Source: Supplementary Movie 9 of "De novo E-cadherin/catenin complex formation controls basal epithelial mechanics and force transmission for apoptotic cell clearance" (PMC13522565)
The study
The authors image live early zebrafish embryos, in which the surface epithelium takes up dying cells, and test what the adhesion receptor E-cadherin does in this process. Death is induced in a subset of embryonic cells by mosaic expression of the pro-apoptotic protein Bax. Earlier work by the group described two epithelial protrusions: phagocytic cups, which engulf targets, and epithelial arms, which push them.

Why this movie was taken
To follow target movement in two conditions. Left, control embryo; right, embryo injected with E-cadherin morpholino (Ecad MO), which lowers E-cadherin. Cyan is probably Lifeact-GFP (F-actin); red is Lyn-tdTomato, a membrane marker co-expressed with Bax in the apoptotic targets. Yellow circles and lines mark tracked targets and their paths. The clock (h:min:s) runs from 00:00:00 to 02:03:00, about 90 s per frame; the exact starting stage is not given. Scale bar 50 µm.

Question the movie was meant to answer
How do apoptotic targets move over time in control and Ecad MO embryos, how fast and how far?

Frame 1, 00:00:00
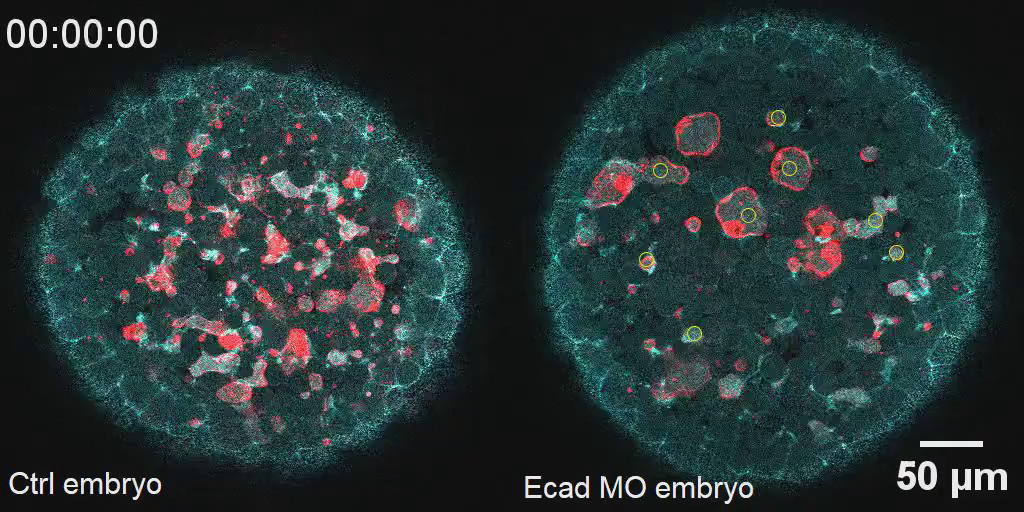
The surface epithelium of an early zebrafish embryo works here as a clearance tissue. Beneath this thin sheet lie dying cells, made by mosaic Bax expression and marked by Lyn-tdTomato in their membranes. Earlier work showed that the epithelial cells engulf such targets with actin-driven phagocytic cups and push them with epithelial arms, which probably spreads targets among more phagocytes. E-cadherin holds embryonic cells together and may also help epithelial cells grip or push targets; comparing target paths with and without its knockdown tests its part in this movement.

Epithelial cells already enclose both embryos, their borders picked out by the probable Lifeact signal around the rim, where the optical section cuts the curved sheet; further in, it probably passes just beneath. Death is under way in both. The control embryo holds many crowded targets, from small fragments to irregular clumps. The Ecad MO embryo holds fewer, more scattered ones, including rounded cells about 32-41 µm across with intact membrane outlines beside small bodies. Uneven Bax inheritance or timing of death could explain this difference as well as E-cadherin loss. F-actin-rich patches touch some targets, but one frame cannot distinguish cups or arms from the targets' own actin, and it shows no movement yet.

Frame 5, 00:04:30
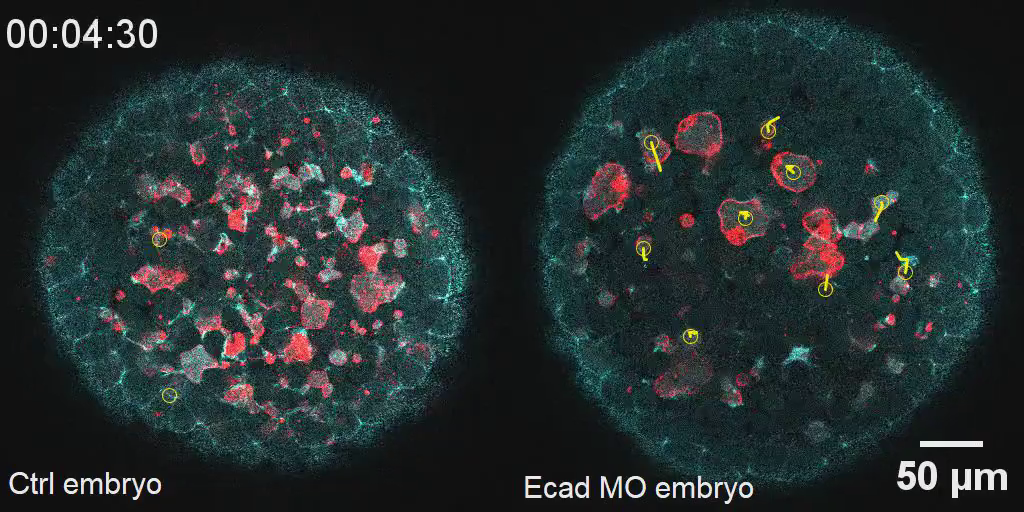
Targets are already moving in the Ecad MO embryo, so lowered E-cadherin has not stopped transport. One travels about 24 µm in 4.5 min, roughly 5 µm/min, and several smaller bodies move about 10-20 µm. Their paths point in different directions and one turns, which argues for local forces rather than whole-embryo drift. The large rounded cells barely shift, perhaps because they are harder to displace or still wedged among neighbours.

In the control embryo, targets change shape between successive time points. Several clumps become angular, with concave sides and drawn-out corners, and F-actin-rich strands run along or between them. Epithelial protrusions may be pushing or pulling them, but unlabelled deep cells could also be squeezing them into the gaps, and the targets' own cortex could be contracting. Tracking has only just begun here on two small targets, so the control has no path yet, and the speeds cannot be compared.

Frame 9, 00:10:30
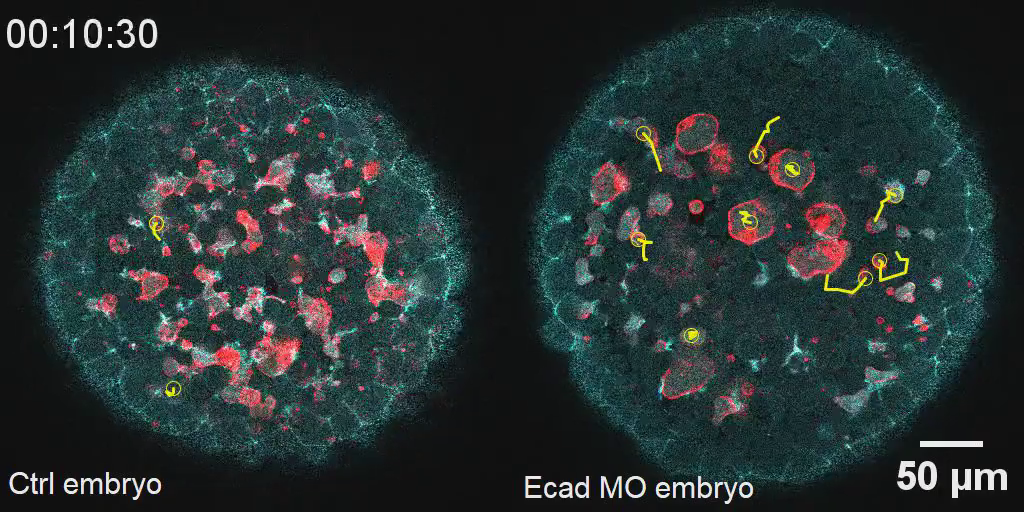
Small targets in the Ecad MO embryo move in bursts and turns, as expected if a force is applied briefly and then released. One covers about 20 µm in 90 s (roughly 13 µm/min), turns sharply, then nearly stalls. Another travels toward it along a bent path of about 40 µm in 6 min, so two targets that began some 65 µm apart are now within about 20 µm. Such opposed paths rule out drift. Epithelial arms could be pushing them, though deep-cell motility could too, and no protrusion can be linked to either burst. The two large tracked cells only jiggle in place.

In the control, the two tracked small targets advance only about 13 and 6 µm, too few for a speed comparison. Untracked targets deform strongly, bridging neighbours or curving around rounded, unlabelled spaces, probably deep cells. This strengthens the squeezing explanation, without excluding epithelial pushing.

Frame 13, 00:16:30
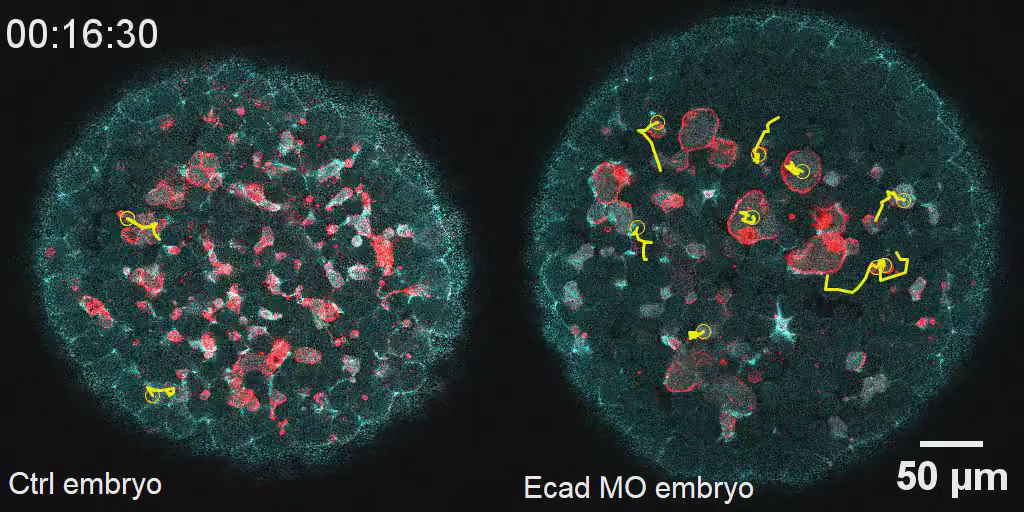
The two Ecad MO targets that were approaching each other meet by about 12:00 and stay together. Having travelled tens of micrometres, they probably became trapped or were taken up by one epithelial cell, though no cup visibly encloses them. Another small target pauses, then reverses about 14 µm, while the large cells still hardly move. An F-actin-rich star with radiating spikes, almost free of Lyn-tdTomato, enlarges and persists without an obvious target. It could be an epithelial protrusion, or an actin-rich deep cell.

Control targets now show similar stop-and-go motion. One waits, then moves about 23 µm, covering about 12 µm in the last 90 s (8 µm/min); the other advances at about 6 µm/min, then stalls. So bursts are not peculiar to E-cadherin loss, although two tracks cannot establish equal speeds. A nearby untracked curved target compacts, then elongates, while others draw out thin tethers, consistent with squeezing or pulling between deep cells.

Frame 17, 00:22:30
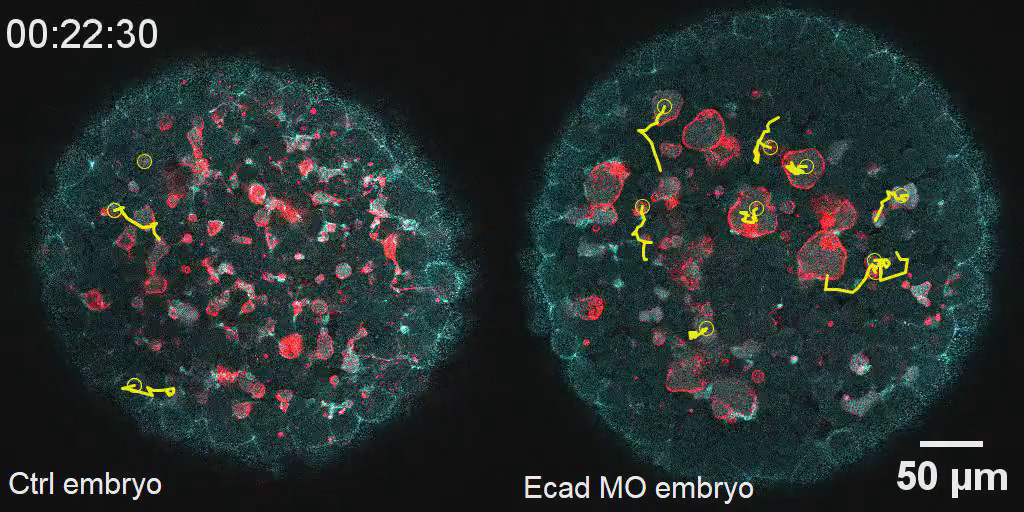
Control targets are being stretched and then released. A bright Lyn-tdTomato body joined to a paler neighbour draws out into a chain up to 19:30, separates by 21:00 and rounds into a ball about 18 µm across by 22:30. Such rounding suggests that an outside load had stretched it, and that its own cortical tension took over once it was freed. Nearby, a compact clump elongates into a narrow column, as expected if deep cells squeeze it, though epithelial pulling or pushing remains possible.

One tracked control target pauses, jumps about 18 µm in 90 s (12 µm/min), slows, then reverses about 10 µm. Its peak speed thus approaches the fastest Ecad MO burst. Tracked Ecad MO targets are now slower: the most mobile shift about 12-17 µm in 6 min, and the meeting pair stays together.

The F-actin star collapses into thin branches by 19:30 and is gone by 21:00, by retraction or by leaving focus, without visibly carrying a target.

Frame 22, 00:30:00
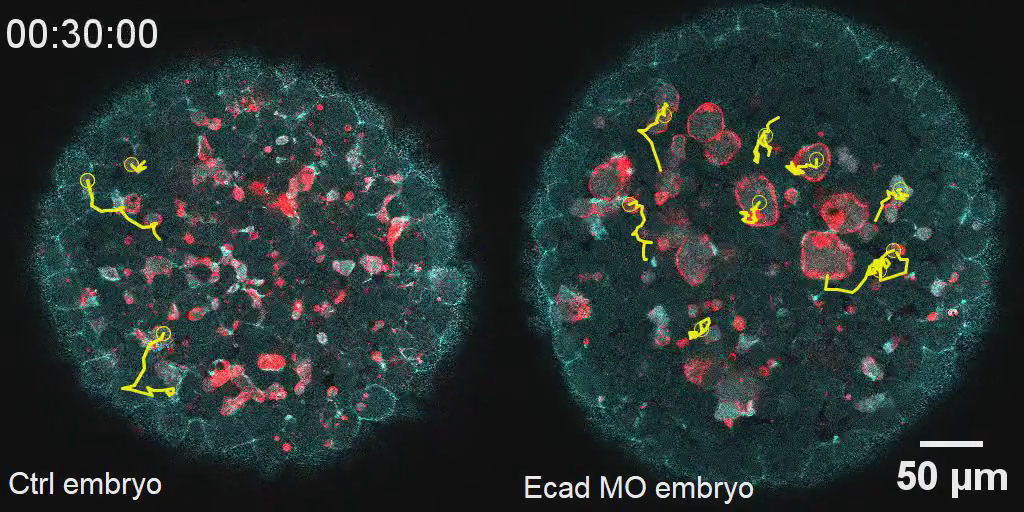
A control target now makes a sustained run, not just a brief burst, so something keeps driving it for several minutes. It turns away from the embryo's edge and covers about 45 µm by 28:30 (7-8 µm/min, fastest at the start), then slows beside other targets and an F-actin-rich patch. A second target heads toward the edge in steps, the last about 15 µm in 90 s (10 µm/min). Such opposed paths rule out drift in the control too. Epithelial arms could push this persistently, but so could moving deep cells, and no arm can be followed behind either target.

The ball released earlier becomes oval and shifts about 20 µm by 27:00 before stalling, so a fairly large body can be moved in the control.

Most tracked Ecad MO targets wander within about 10-15 µm. One of the meeting pair leaves the other, but slowly: about 17 µm in 7.5 min, with no 90-s step above about 9 µm. Burst-like travel is therefore missing from the Ecad MO tracks in this interval, and sustained travel is clearer in the control. Several large Ecad MO cells stay rounded or become rounder, perhaps because they are squeezed less.

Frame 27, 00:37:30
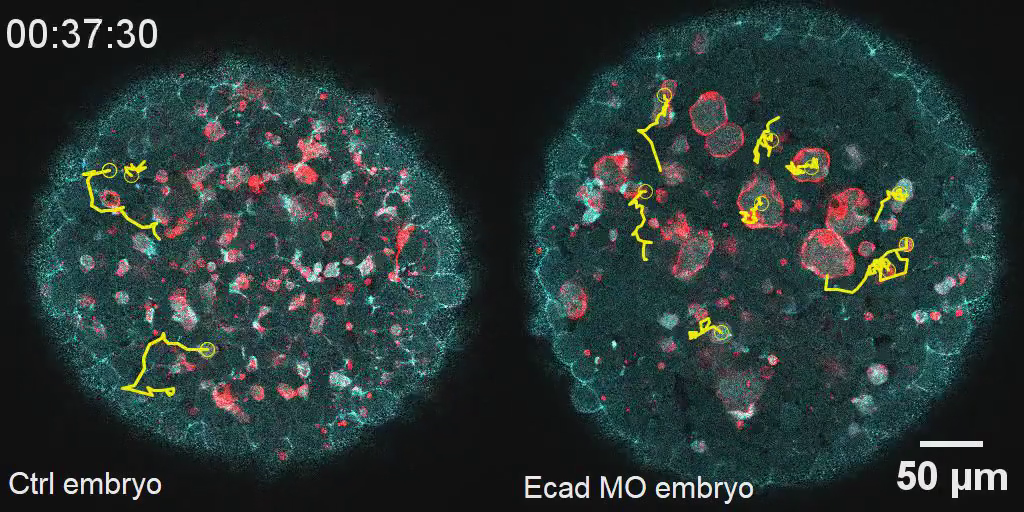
Control targets are again driven in episodes, and a path's direction is not kept. The target that stalled after its sustained run turns sharply and accelerates across the tissue: about 4-7 µm per 90 s at first, then 9, then 16 µm (11 µm/min), or some 38 µm in all. Another hovers near the edge until 34:30, then reverses inward about 20 µm in 3 min. Reversal so close to the surface epithelium suggests a renewed push, possibly by an arm, but none is traceable and deep cells could do the same.

The central chain of control targets resolves into separate, mostly compact bodies by 33:00, and a bright oval target dwindles in place and vanishes, probably by leaving the optical section.

Ecad MO targets shift mostly 10-16 µm, and large cells barely travel, although some become angular, so they are not free of load. The meeting pair is now about 25 µm apart, which weakens my suggestion of stable trapping or shared uptake.

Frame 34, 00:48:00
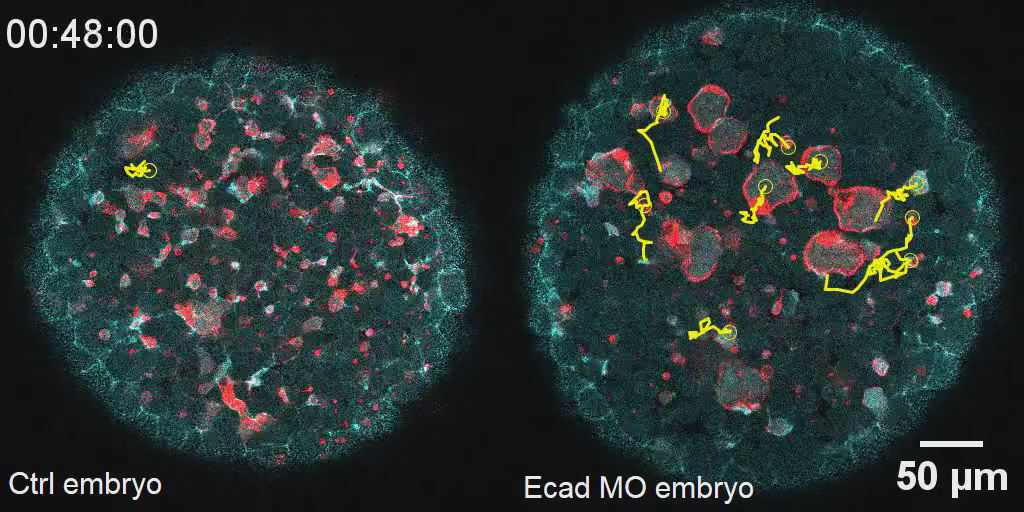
In the control, F-actin-rich branches now reach between the targets. One branched structure near the edge becomes clear by 45:00, thickens and extends to about 50 µm by 48:00, carrying little Lyn-tdTomato and running up to a bright target. Its length and branching suit an epithelial arm better than anything so far, but no target visibly moves ahead of it. A second F-actin-rich strand appears by 46:30 beside a target that has been drawn into a bent column since 43:30, while an adjacent pale body narrows; squeezing and epithelial pushing both remain possible.

Two control tracks end (by 39:00 and 45:00), probably through loss of focus or identification; that is not evidence of uptake. The remaining tracked target only hovers.

In the Ecad MO embryo, most tracked targets shift 6-16 µm over 10.5 min, and the former pair about 20 µm each. One of the pair waits until 45:00, then jumps about 13 µm in 90 s; the two are now about 35 µm apart. Most of these shifts point the same way, as do those of the large cells, so part of them may be shared drift. Several large cells become angular, so deforming forces clearly act here too, with little transport.

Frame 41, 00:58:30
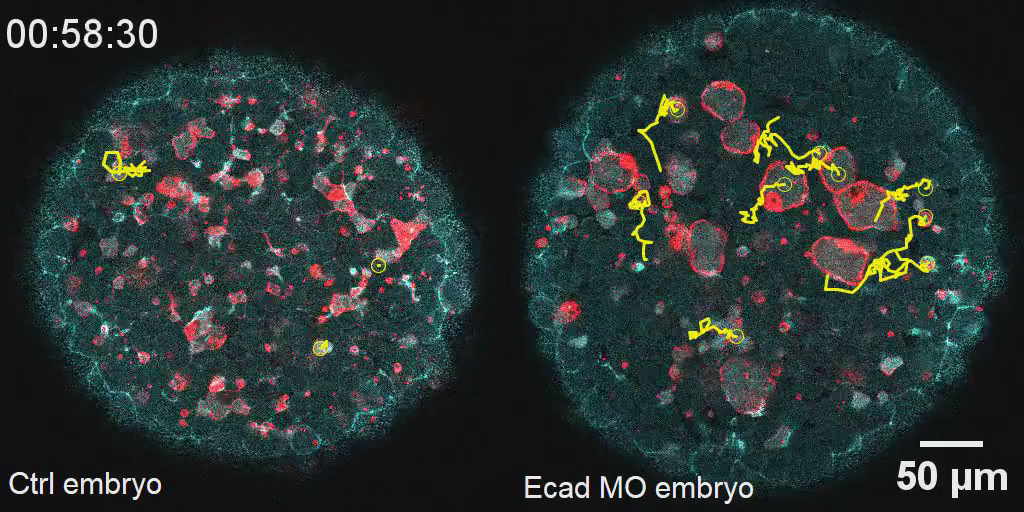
In the control, F-actin-rich strands withdraw or leave focus, and their apparent targets barely travel. The branched structure I likened to an epithelial arm frays by 51:00 and is largely gone by 55:30, while the bright target at its tip stays put and spreads into a triangle. It may have gripped or probed, but it did not visibly push. The bent column shortens into a compact body by 51:00 as the strand beside it fades, so a local load was probably released.

An F-actin-rich crescent caps a bright central target from about 52:30 to 57:00. This could be a phagocytic cup or the target's own cortex; no completed engulfment is seen.

One control target runs about 37 µm edgeward in 4.5 min (8 µm/min), then loops back inward, again without a traceable pusher.

In the Ecad MO embryo, movement is slower. One target needs 7.5 min to advance about 25 µm, in steps of at most about 8 µm, and stops by 55:30; another makes a single 13 µm step (9 µm/min). Most others shift only 6-15 µm, largely in the same direction as the large cells, which themselves move 15-18 µm, and as the unlabelled tissue around them. Shared tissue drift or embryo rotation therefore inflates these short displacements.

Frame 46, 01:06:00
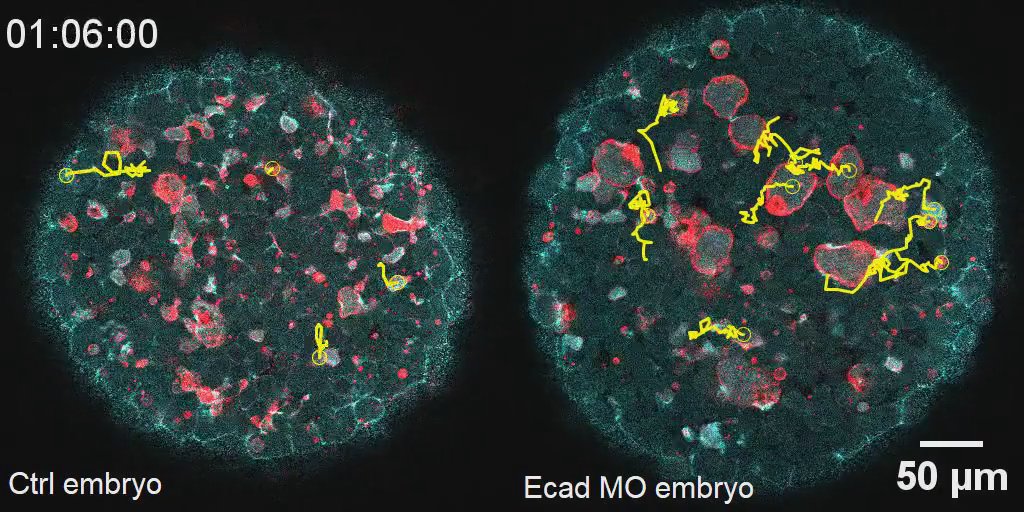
Control targets are still moved in brief, strong episodes. One advances toward the embryo's edge in steps of roughly 10 µm, pauses, then jumps about 20 µm in 90 s (13 µm/min) and stops near the surface epithelium. Another separates from a paler body, moves about 20 µm away over 4.5 min, then returns some 24 µm in 90 s (16 µm/min), the fastest tracked step so far. Slow departure with fast return could mean elastic recoil after a load is released, or a push from the opposite side; an exchanged identity in this crowded spot is also possible. A newly tracked target drifts about 20 µm. An elongated chain nearby splits into compact bodies by about 1:01:30, as others did earlier.

In the Ecad MO embryo, two targets are still driven independently. One that had stopped beside a large cell jumps back about 18 µm by 1:00:00 (12 µm/min), against the shared drift, and ends some 24 µm from where it started, so only a local force can explain it. Another jumps about 16 µm by 1:01:30 and comes to rest beside a tracked neighbour at an F-actin-rich body, which could be a cup, an arm or an actin-rich target. Most others shift only 5-13 µm, several of them alongside the large cells, so their independent movement is smaller still.

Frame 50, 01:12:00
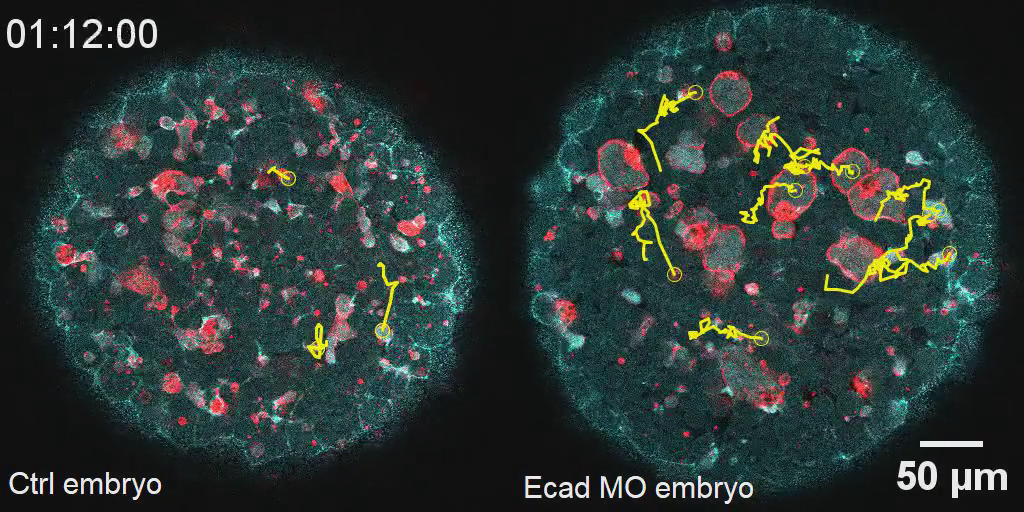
With E-cadherin lowered, a small target can still be driven hard and far: one accelerates past nearly static large cells, covering about 50 µm, including about 14 and then 28 µm in the last two 90-s steps (the latter 19 µm/min, the fastest tracked so far). Neither drift nor slow jostling explains this. It shows that sustained travel is possible here, although no other tracked Ecad MO target has yet made such a run. Another jumps about 14 µm, then slows. No protrusion can be linked to either.

One control target likewise speeds up along the embryo's edge, moving about 10 and then 25 µm per 90 s (16 µm/min), then stops abruptly, as if briefly pushed. The control track that had reached the edge ends after 1:09:00, probably lost from focus or identification.

A compact control clump hollows on one side and bends into an arch around a rounded, unlabelled space, probably an intruding deep cell, though an epithelial indentation is possible. Elsewhere, an F-actin-rich crescent wraps part of a Lyn-tdTomato body for several minutes and is still open at 1:12:00; this could be a cup or the target's own cortex.

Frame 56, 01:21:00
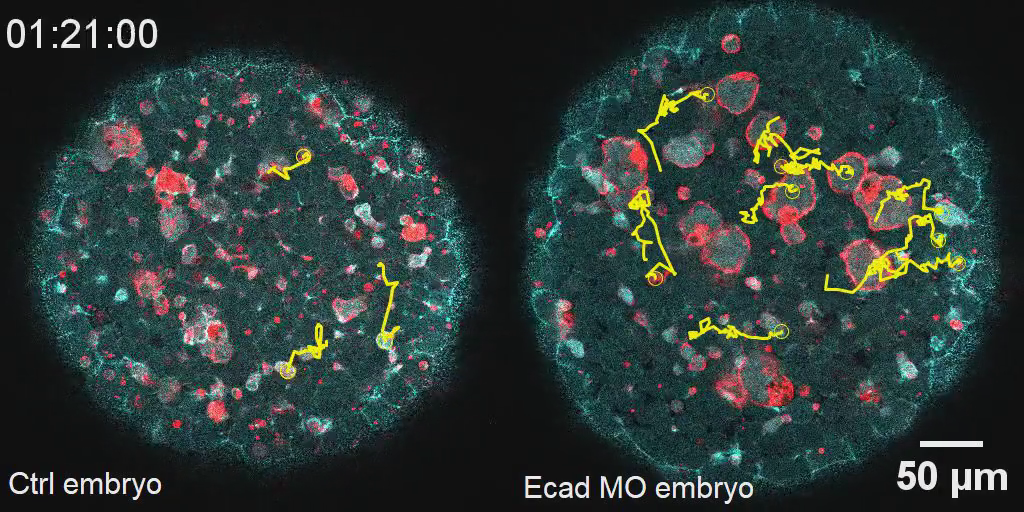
In the control, an F-actin-rich crescent now closes around a target, the nearest thing to engulfment so far. Open at 1:12:00, it meets itself around a Lyn-tdTomato body by about 1:15:00 and forms a ring about 18-20 µm across, pressed against a paler, F-actin-containing body. A cup closing into a phagosome would look like this, and so would a target rounding up inside its own actin cortex; one optical section cannot separate them, nor show whose actin it is.

One control target jumps about 17 µm by 1:18:00 (11 µm/min), then stops. Another moves off in steps, about 30 µm in all. An F-actin-rich branched structure appears beside the target stalled near the edge at 1:13:30 and is largely gone by 1:18:00. It could be an epithelial arm, but the target shows no sustained transport. The arched clump becomes compact again as its unlabelled space closes, fitting withdrawal of a deep cell or indentation.

Fast displacement in the Ecad MO embryo again lacks persistence: the target that made the 50 µm run waits until 1:13:30, veers off in two steps of about 15 µm (roughly 10 µm/min), then stalls from 1:16:30. Two others creep about 17-20 µm, part of it probably shared drift. Large cells nearby barely move, so a new local force probably acts on the fast one, but no arm is traceable.

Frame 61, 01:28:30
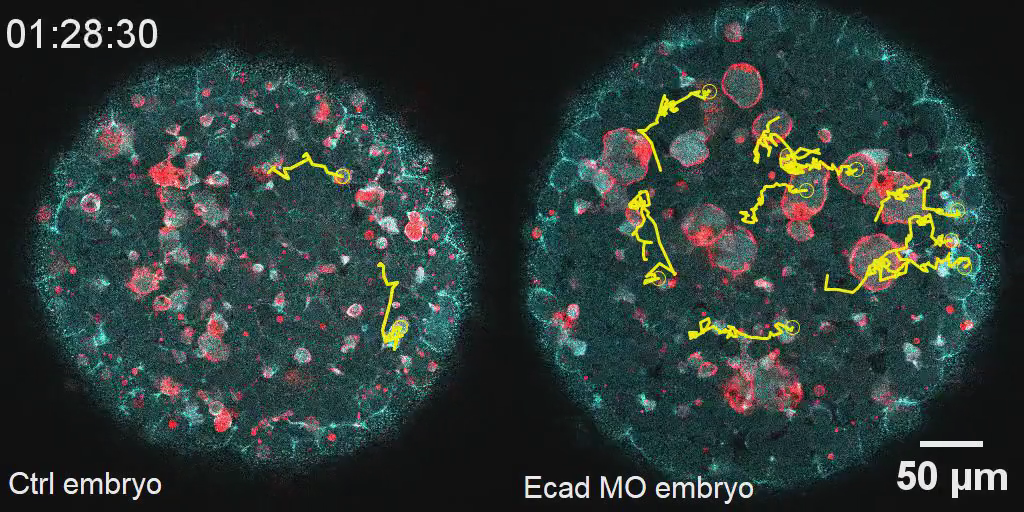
Control targets are still carried independently over tens of micrometres, while Ecad MO targets now barely leave their neighbours. One control target, stalled until about 1:22:30, travels roughly 35 µm in uneven steps, the last about 13 µm in 90 s (9 µm/min). An F-actin-rich target near the edge jumps about 14 µm, creeps, then returns about 16 µm, so it is pushed or pulled but not steadily transported. Another control track ends after 1:24:00, which is not evidence of uptake.

The F-actin ring around a control Lyn-tdTomato body stays closed at 1:24:00, opens on one side by 1:27:00 and weakens by 1:28:30, with the body still inside. Loss of actin after closure is what a sealed phagosome does in other phagocytes, but a relaxing target cortex or a shift in focus would look alike, so engulfment remains possible and unproven. A bent control target stretches into a spindle at 1:22:30, then rounds up by 1:27:00, as if a local load eased.

Most Ecad MO targets shift 3-11 µm (one about 17 µm), mainly alongside large cells that move about 10 µm, so shared drift probably explains much of this. Several large cells become rounder, consistent with less squeezing.

